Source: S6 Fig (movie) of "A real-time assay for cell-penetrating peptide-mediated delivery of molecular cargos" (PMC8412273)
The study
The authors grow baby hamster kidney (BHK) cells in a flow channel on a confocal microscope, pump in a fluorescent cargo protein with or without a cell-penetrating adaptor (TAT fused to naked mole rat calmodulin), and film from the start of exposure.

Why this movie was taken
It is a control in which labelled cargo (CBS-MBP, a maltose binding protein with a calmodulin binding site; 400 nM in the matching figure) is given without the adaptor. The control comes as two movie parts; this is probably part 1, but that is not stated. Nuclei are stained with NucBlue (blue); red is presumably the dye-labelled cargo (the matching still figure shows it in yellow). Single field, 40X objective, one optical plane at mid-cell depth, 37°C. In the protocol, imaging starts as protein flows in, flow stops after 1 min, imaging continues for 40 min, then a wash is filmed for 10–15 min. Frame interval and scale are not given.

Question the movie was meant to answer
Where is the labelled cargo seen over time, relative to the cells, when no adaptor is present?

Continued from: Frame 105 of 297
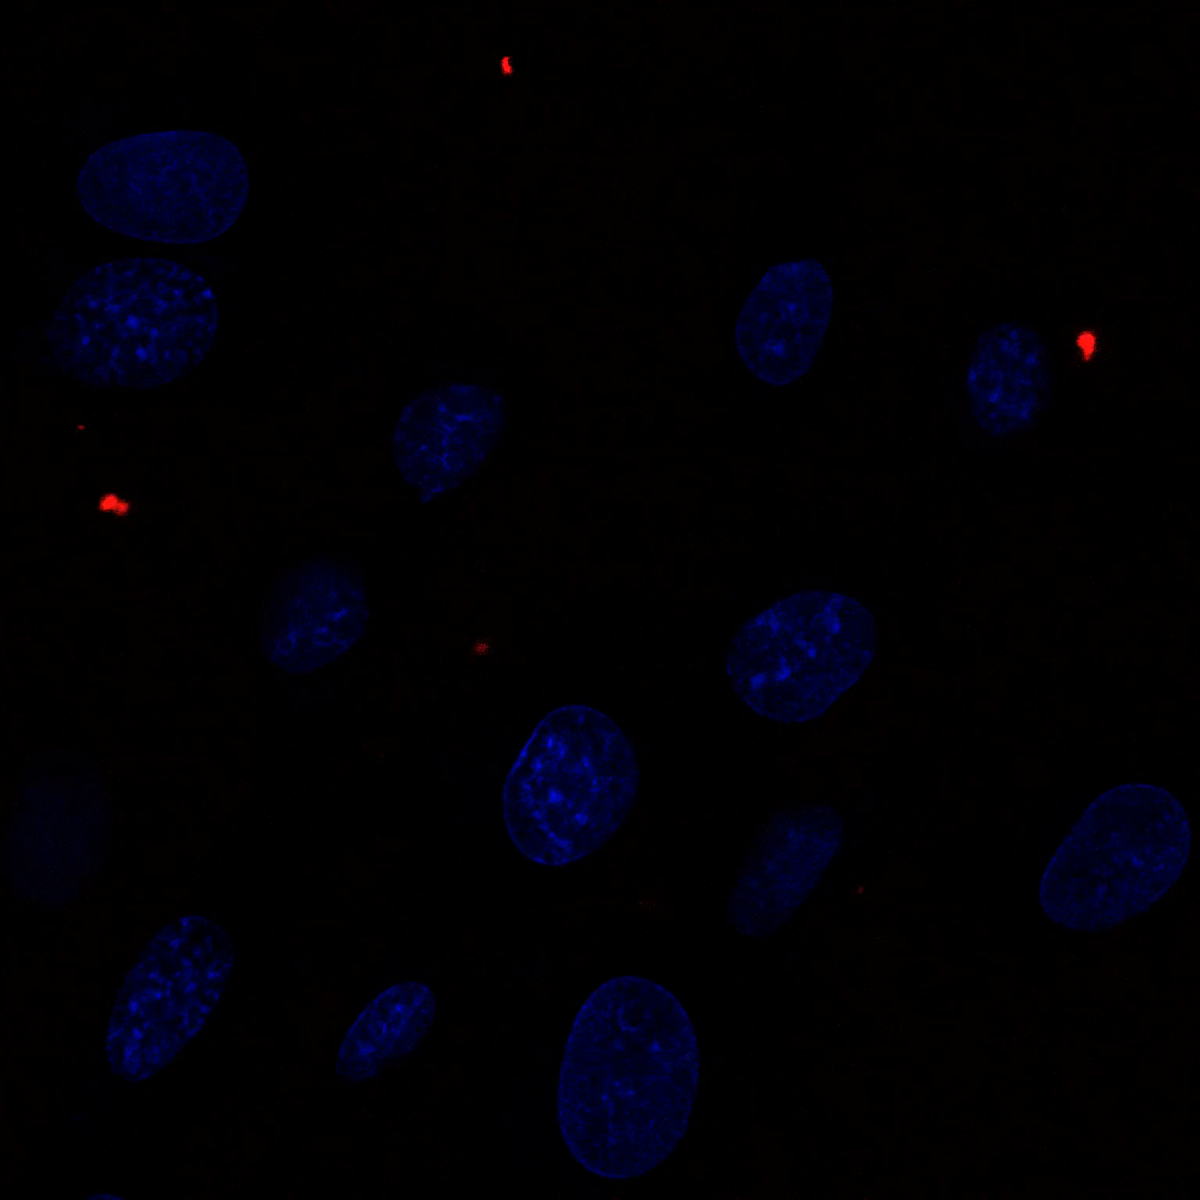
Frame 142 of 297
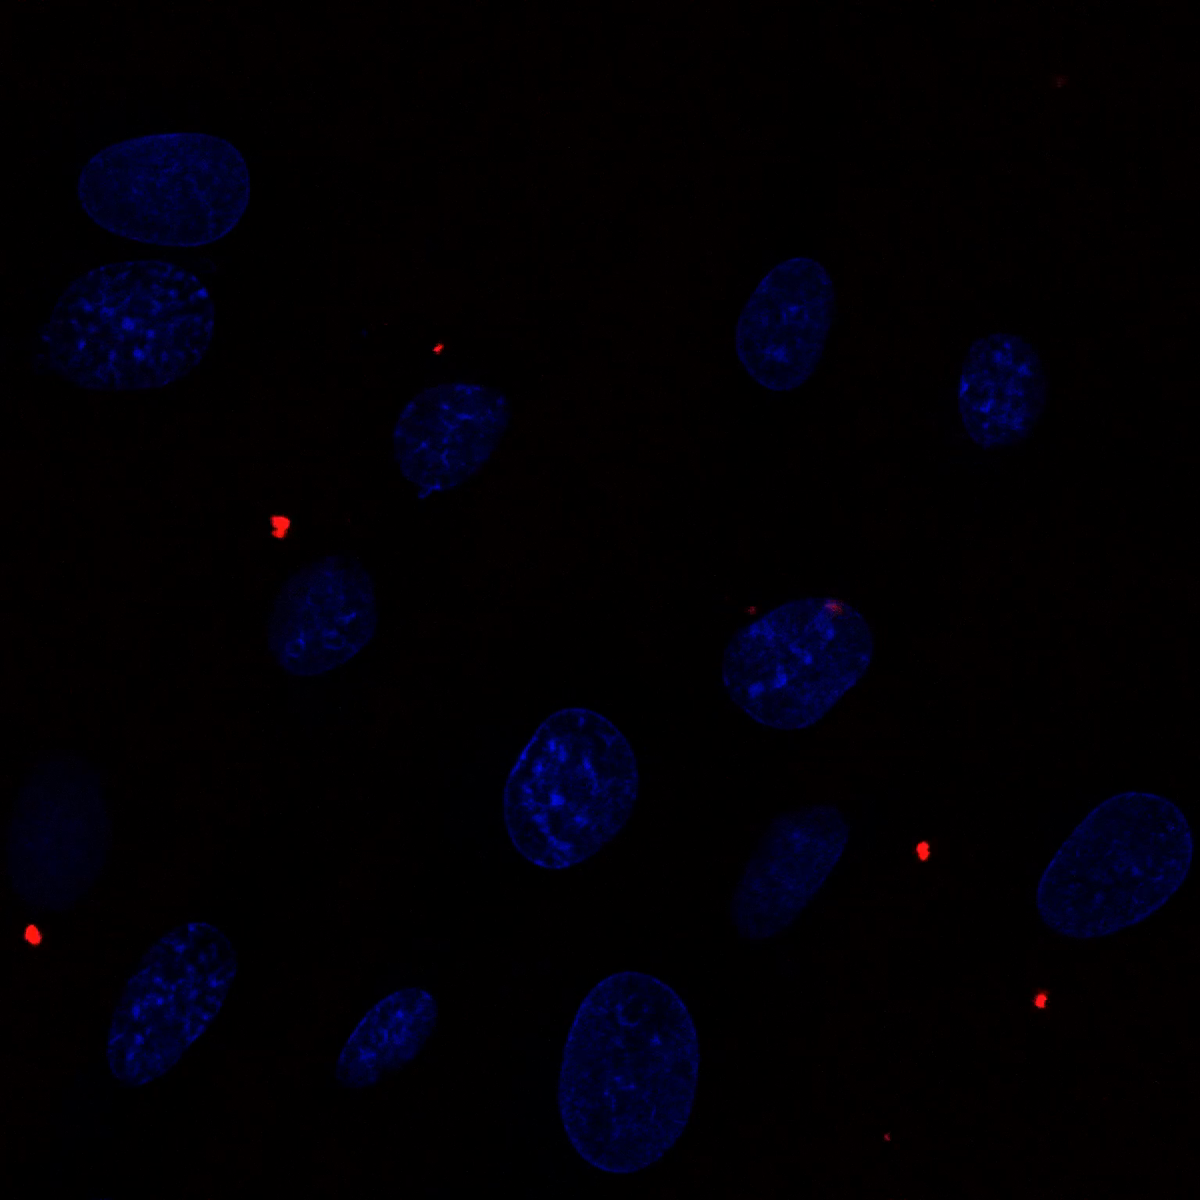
The BHK cells still do not visibly take up CBS-MBP; the clumped cargo behaves like material suspended in the medium. One two-lobed clump can be followed from below the paired nuclei to beside the dim nucleus left of centre. It doubles back, changes outline and briefly fades, as a tumbling aggregate crossing the optical plane would, while the nuclei barely move. Several others also wander, with a weak average drift in one direction, so slow flow or convection probably adds to Brownian motion. Crowded cytoplasm would hold such large particles far more tightly. The clump beside the small rightmost nucleus lingered, then left, so it did not attach stably.

Another clump has been appearing on and off within the outline of the nucleus right of centre since about frame 135, changing position each time; it is now a faint spot near that border, with a second just beside the nucleus. It probably lies above the cell, but brief surface contact is possible; nuclear entry is not shown. Dissolved cargo still outlines the cells as dark gaps that have not filled in, so exclusion holds.

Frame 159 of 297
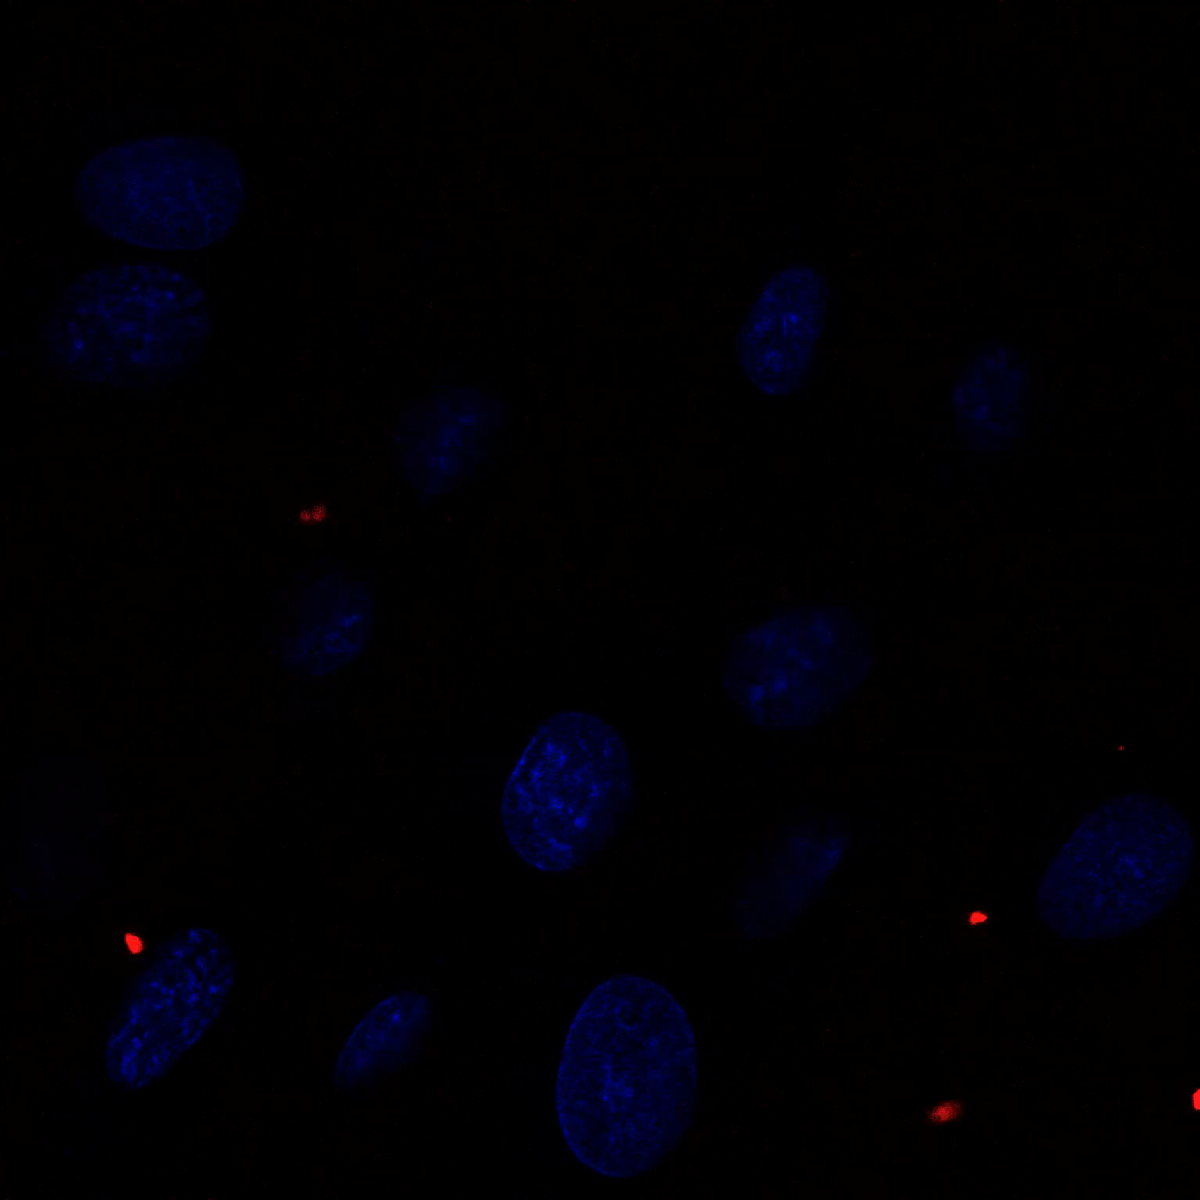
The BHK cells still take up no visible CBS-MBP, and the clumps' movements now argue more strongly that the cargo is outside. The spot over the nucleus right of centre brightens within the nuclear outline until about frame 147, moves out to nearly half a nuclear length beyond it, then returns to hover along and just outside the border before it is lost. Material inside could not cross an intact nuclear envelope so freely, so it was probably suspended above the cell.

The two-lobed clump beside the dim nucleus left of centre rotates and flickers but gains little distance. It may be loosely tethered to the cell surface or just diffusing slowly. Another drifts about half a nuclear length and now sits beside the lower-left nucleus; contact there is unproven. Two clumps near the rightmost nucleus drift in diverging directions, and the clumps as a group show no net drift in this interval, weakening my suggestion of a common flow.

Most nuclei dim together only at the end, with smaller outlines, fitting another focal shift and not DNA loss. Dissolved cargo remains in the medium at about five times the level over thick cell bodies, so the cells still exclude it.

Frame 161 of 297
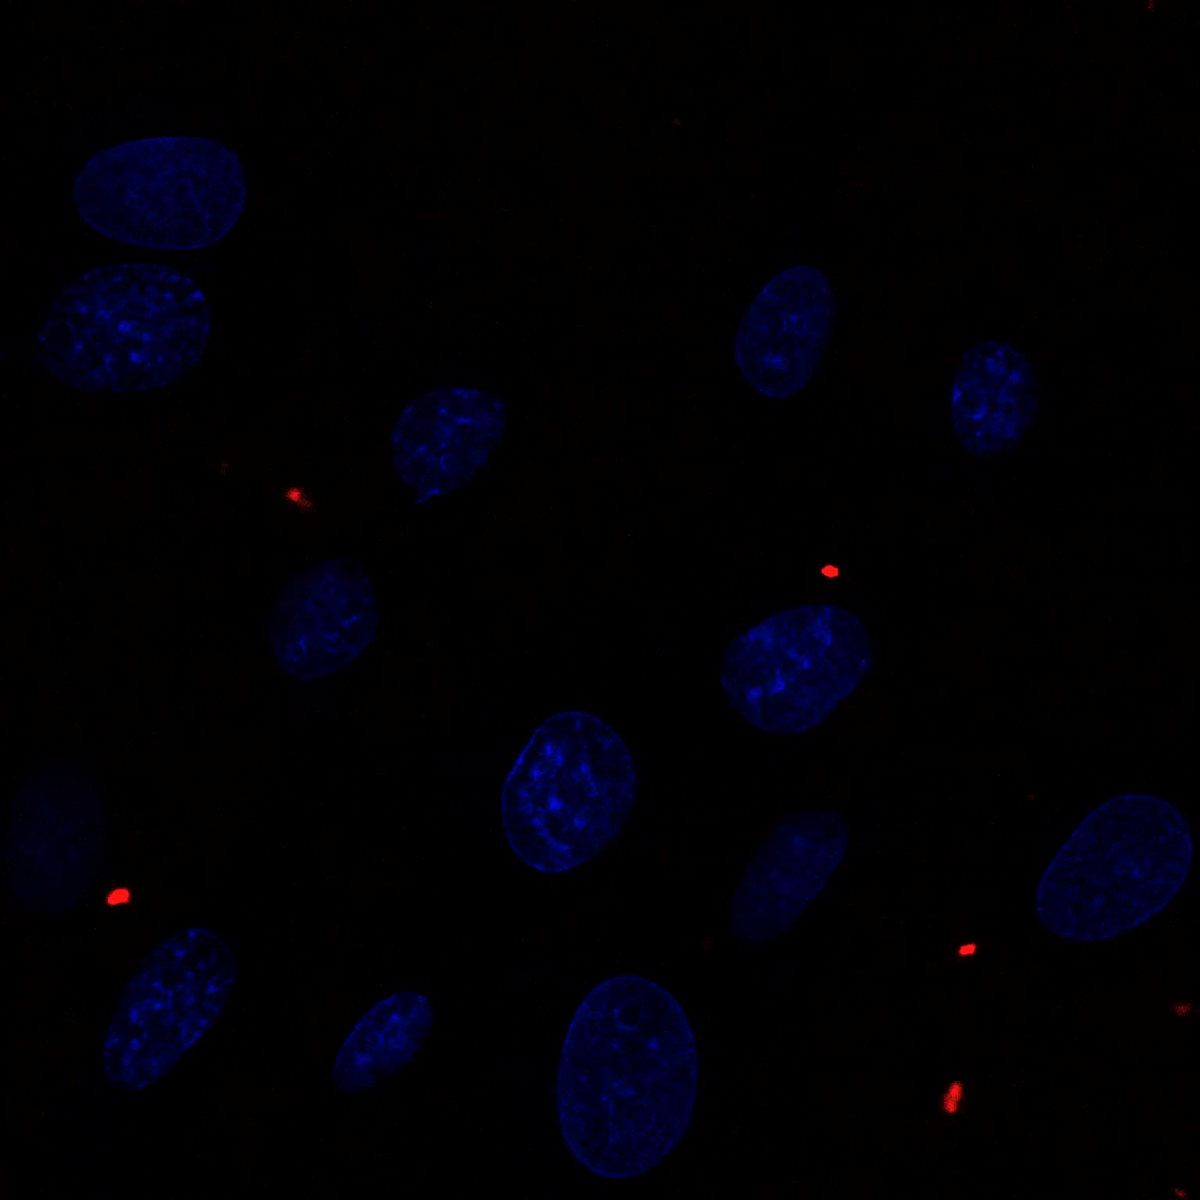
The BHK cells still show no lasting uptake or surface capture of CBS-MBP, and the clumped cargo stays mobile beside them. The clump next to the lower-left nucleus moves away toward the dim nucleus at the far left, ruling out firm attachment where it was. The two-lobed clump swings from lying flat to slanted and shifts further than the nuclei do, which weakens the tethering idea without excluding it. An elongated clump right of the large lower nucleus bends or tumbles, as a loose, irregular aggregate would in fluid. Just beyond the nucleus right of centre a clump brightens without moving sideways, probably the one that faded from that spot a few frames ago and has re-entered the optical plane. A speck over an upper-left nucleus is gone by the next frame, so it gives no evidence of nuclear entry.

Most nuclei quickly regain brightness and full outlines, confirming a focal shift. The large lower nucleus again shows its small stained ring, probably chromatin around a nucleolus. In these two steps the cells also remain dark gaps in the faint dissolved cargo, so its exclusion continues.

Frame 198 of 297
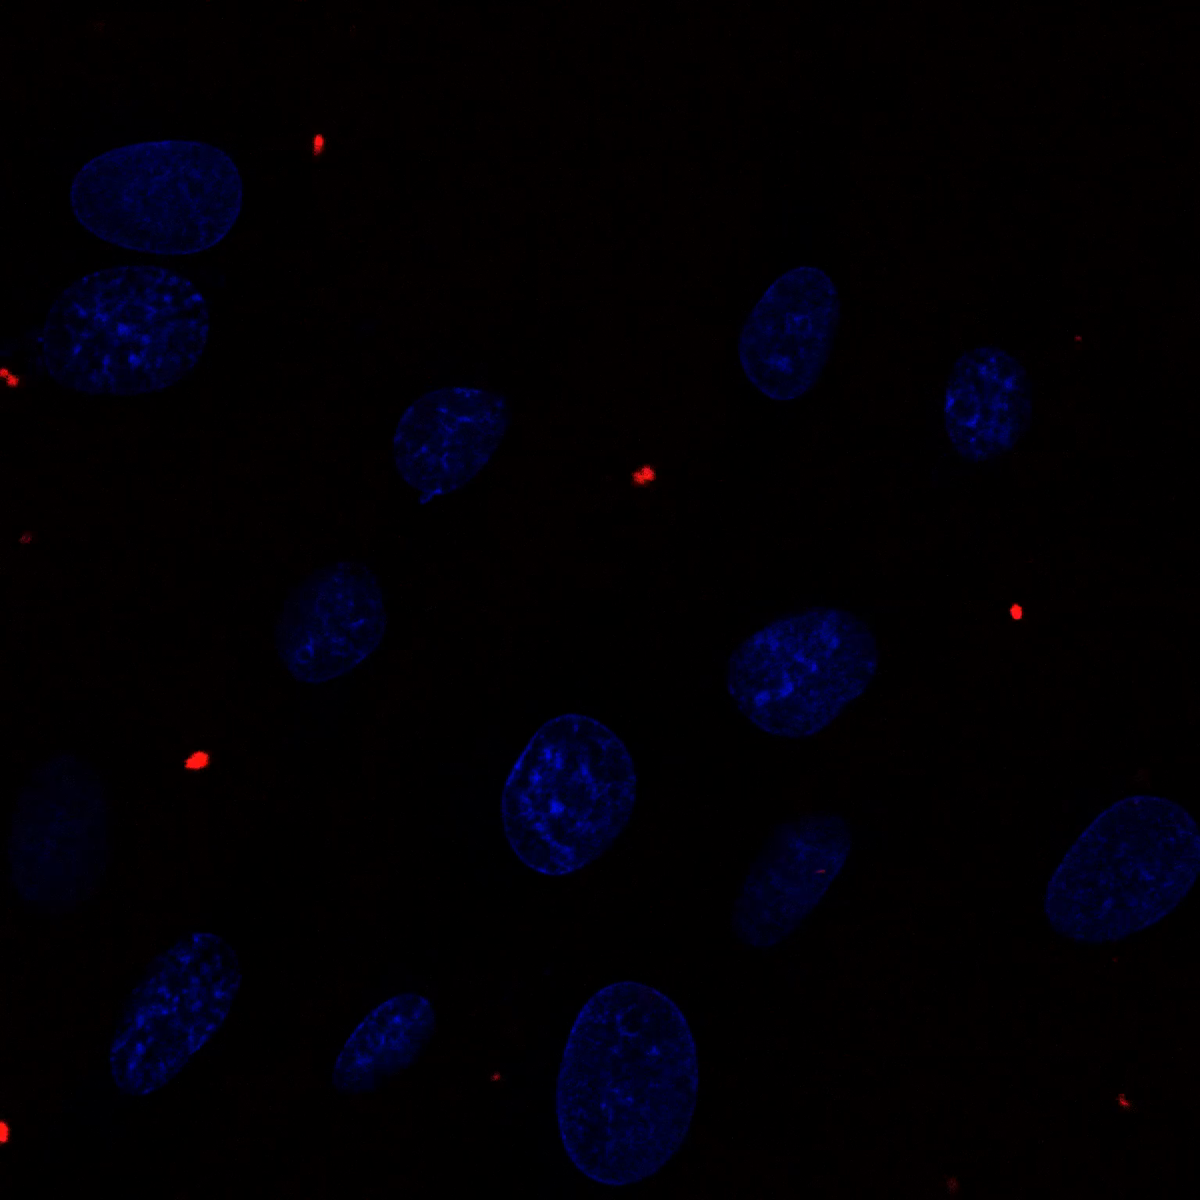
The BHK cells still do not visibly take up or hold CBS-MBP, and one clump now gives the clearest evidence that the cargo is outside. The two-lobed clump leaves the dim nucleus left of centre, dims as it crosses the outline of the pointed nucleus around frames 182 to 185, brightens again at the far edge and carries on about a full nuclear length beyond it. Material held in cytoplasm could hardly pass across a neighbouring nucleus and leave again, so it probably travelled through medium over the cell; this rules out the lasting tether I had left open.

Other clumps wander too, with a clear average drift one way but one at the far left turning back, so Brownian motion with weak flow is plausible. Cargo overlies the edge of the rightmost nucleus more than once and leaves each time; a clump within the lower-left nucleus's outline near frame 187 is also gone. A faint speck within the slender nucleus's outline does not show nuclear entry. The nuclei stay intact. The cells remain dark in the faint dissolved cargo, at about a quarter of its level, so they still exclude it.

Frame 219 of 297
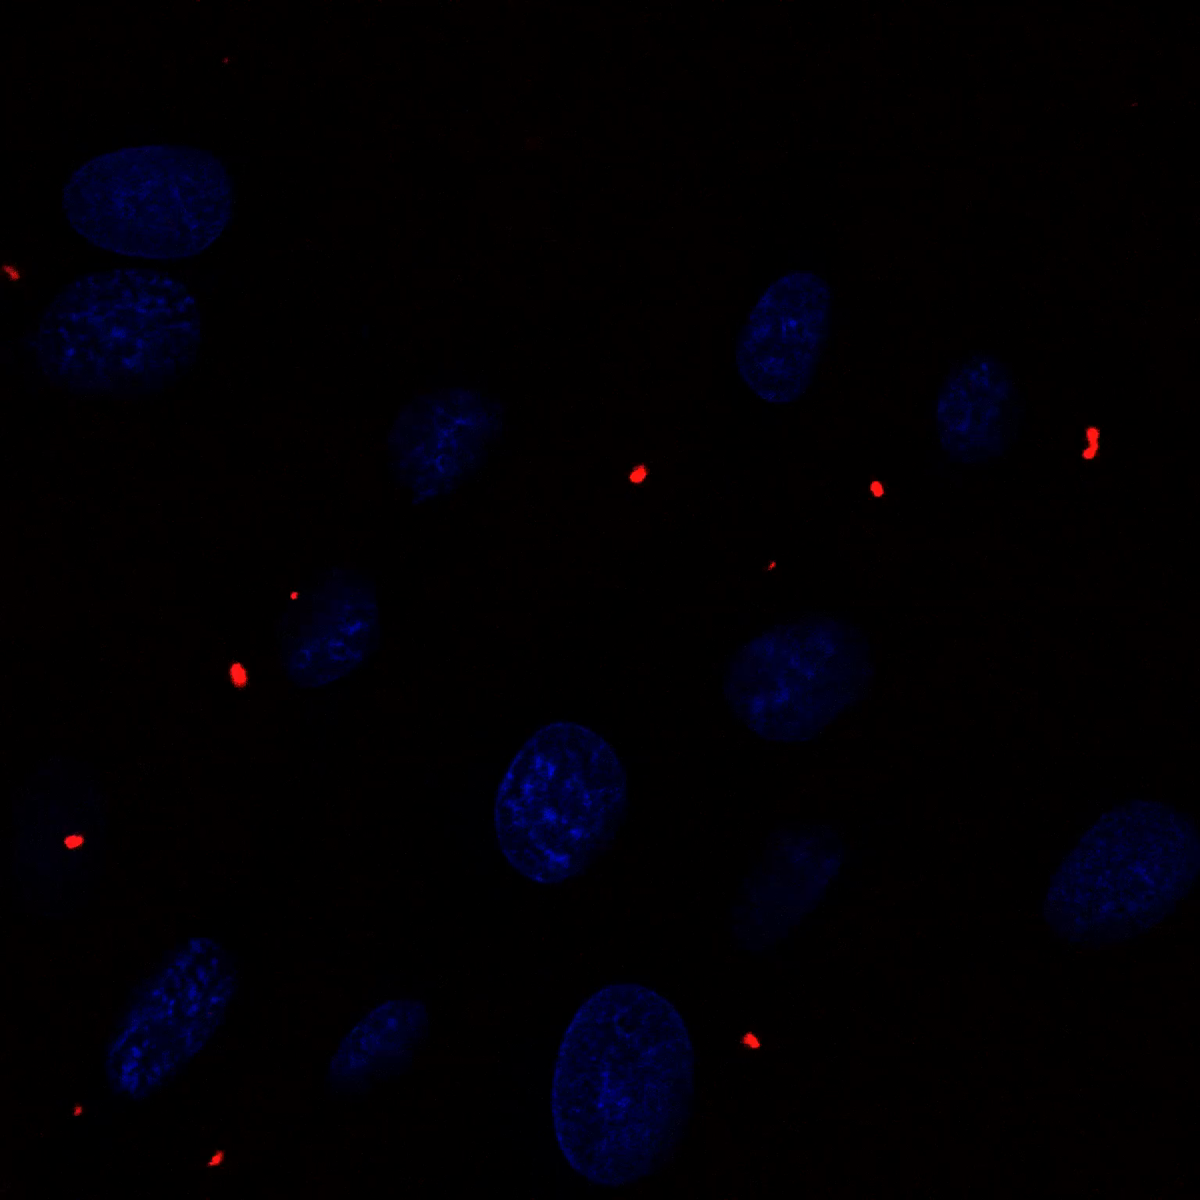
The BHK cells still do not visibly take up or hold CBS-MBP, and clump motion now looks more like random wandering than flow. The two-lobed clump between the pointed nucleus and the upper-right nuclei switches between paired and compact outlines as it tumbles, strays about a third of a nuclear length, then returns nearly to where it began; steady flow would have carried it away, so any drift is weak here.

An elongated clump comes into view at the small rightmost nucleus's edge and moves off into the space beside it. Another wanders up to the border of the dim nucleus left of centre around frame 217, then backs away. The speck in the slender nucleus's outline is lost, against nuclear retention. A bright clump enters from beyond the field near frame 215 and within a few frames overlies the far-left nucleus; that nucleus lies mostly out of the plane, so the clump may be in medium above the cell. Most nuclei dim only at the end, consistent with another focal shift. Dissolved cargo still fills the medium and not the cell bodies, which stay at about a quarter of its level.

